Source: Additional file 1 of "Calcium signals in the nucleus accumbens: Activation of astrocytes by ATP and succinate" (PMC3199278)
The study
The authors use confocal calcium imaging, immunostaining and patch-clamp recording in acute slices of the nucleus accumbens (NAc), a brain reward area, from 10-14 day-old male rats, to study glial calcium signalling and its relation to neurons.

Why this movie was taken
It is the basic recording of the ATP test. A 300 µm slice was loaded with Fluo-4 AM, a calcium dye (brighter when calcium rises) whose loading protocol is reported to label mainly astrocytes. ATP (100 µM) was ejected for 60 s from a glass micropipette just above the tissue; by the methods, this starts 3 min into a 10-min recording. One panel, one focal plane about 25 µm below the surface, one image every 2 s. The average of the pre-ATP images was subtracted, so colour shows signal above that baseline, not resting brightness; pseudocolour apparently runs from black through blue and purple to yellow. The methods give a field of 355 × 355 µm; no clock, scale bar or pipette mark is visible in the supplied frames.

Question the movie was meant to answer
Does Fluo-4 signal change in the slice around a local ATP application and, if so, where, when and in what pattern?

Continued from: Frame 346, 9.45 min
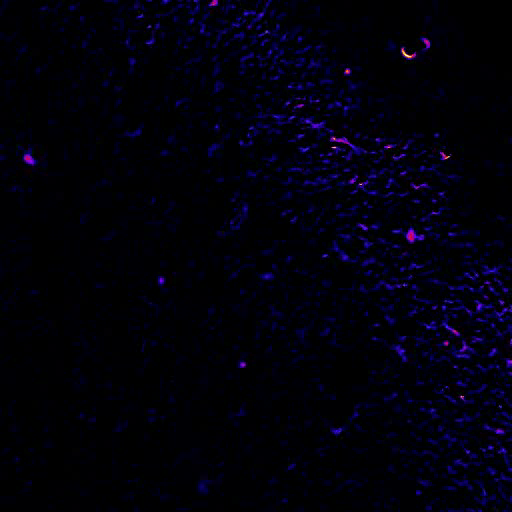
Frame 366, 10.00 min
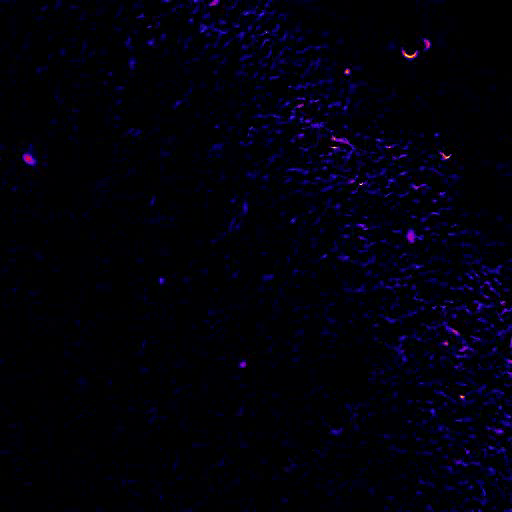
The network ends the nominal 10-min recording near rest, but the spontaneously active cell raises calcium once more, its third main peak since 7.89 min. Its soma, dimmed at 9.45 min, is intensely bright 5 s later, stays so at 9.64 min, then declines through 9.92 min to a modest level by 10.00 min. This peak follows the last by only about 20-30 s, against just over a minute before. Irregular spacing and incomplete recovery between peaks fit IP3-gated stores releasing again while still partly filled, probably helped by calcium entry. They strengthen the case for oscillation but not for a fixed rhythm. At most a faint halo appears and no neighbour follows, so the signal stays within the cell. The cell had fired before ATP, so it can do so unprimed; it now fires more often than before the pulse, but one cell cannot show that ATP caused this.

The slowest-recovering soma dims slightly in the last step, which favours residual calcium over a purely fixed residue, although the crescents' altered outline shows that tissue displacement continues.

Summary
Nucleus accumbens astrocytes can sense extracellular ATP through purinergic receptors. In astrocytes elsewhere, P2Y receptors release stored calcium through IP3, P2X channels admit calcium from outside, and pumps restore rest. Before ATP, the network was quiet except for isolated events, including a transient near 1.0 min that appeared in a process-like patch one image before its soma. From 2.77 min, close to the scheduled ejection, Fluo-4 rose in a cluster and within seconds in scattered cells. The edge advanced at roughly 15-20 µm/s, so by 3.01 min responders lay up to about 250 µm away, and late cells were still joining at 3.45 min. Recovery began in a few cells by 3.10 min and outweighed recruitment by 3.59 min. Individual cells then followed different courses: brief transients, long plateaus or repeated rises, with two cells each giving three between 3.0 and 4.4 min. Most were near baseline by 5.64 min, and the last near-maximal soma was faint by 6.93 min. Isolated cells later fired without spreading waves. One, the same cell that had fired before ATP, did so repeatedly between 7.89 and 9.64 min.

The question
Partly. Fluo-4 clearly changes: the tissue is near baseline at 0.00-2.55 min, dozens of cells are raised at 3.01-3.45 min, and most recover by 5.64-6.93 min. The response spreads outward from the first cluster. Across about 90 responding sites, later onset goes with greater distance (rank correlation about 0.7), but neighbours can differ by many seconds and gaps stay dark. Timing makes ATP the likely cause. However, the pipette is not visible, so position relative to the source is unknown, and without a vehicle ejection a mechanical contribution remains possible, since fluid ejected at astrocytes can itself raise their calcium [PMC7724146]. Tissue displacement makes the outlines near the signal-poor corner unreliable and probably explains a shared step down near 6.74 min. Only about 220-230 of the 366 frames are distinct, which at 2 s per image would span about 7.5 min rather than 10, so clock times are approximate and the true spread could be about a third faster. The movie cannot identify cell types or receptors, or separate direct ATP action from relay: waves in cultured astrocytes move at about 9-23 µm/s [PMC5640625].

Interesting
1. Close neighbours recover very differently: by 3.32 min one soma fades while another about 18 µm away stays bright, and some remain high until 4.82 min or later. Receptor sets, stores or calcium entry may differ; in olfactory bulb astrocytes, store-operated entry sustains the late plateau after noradrenaline [PMC8021869]. The difference is clear, its cause is not. Test with P2Y/P2X blockers, calcium-free solution and store depletion, then immunostain the same cells.

2. Some somata brighten within haze already raised (3.01-3.32 min), and the pre-ATP transient also began beside its soma. Astrocyte processes may respond first. I am moderately unsure, because overlapping cells could mimic this and some somata show no prior haze. Test with faster volumetric imaging of sparse, membrane-targeted GCaMP.

3. Some cells fire repeatedly. Two ATP responders rise three times, about 30-45 s apart. Another cell fires at 1.0 min before ATP, answers ATP only at 3.45 min, and has three main peaks after 7.89 min. Its intrinsic activity is convincing; whether ATP made it more frequent is a guess. Compare longer recordings before and after ATP or vehicle, with and without store depletion or blocked neuronal firing.

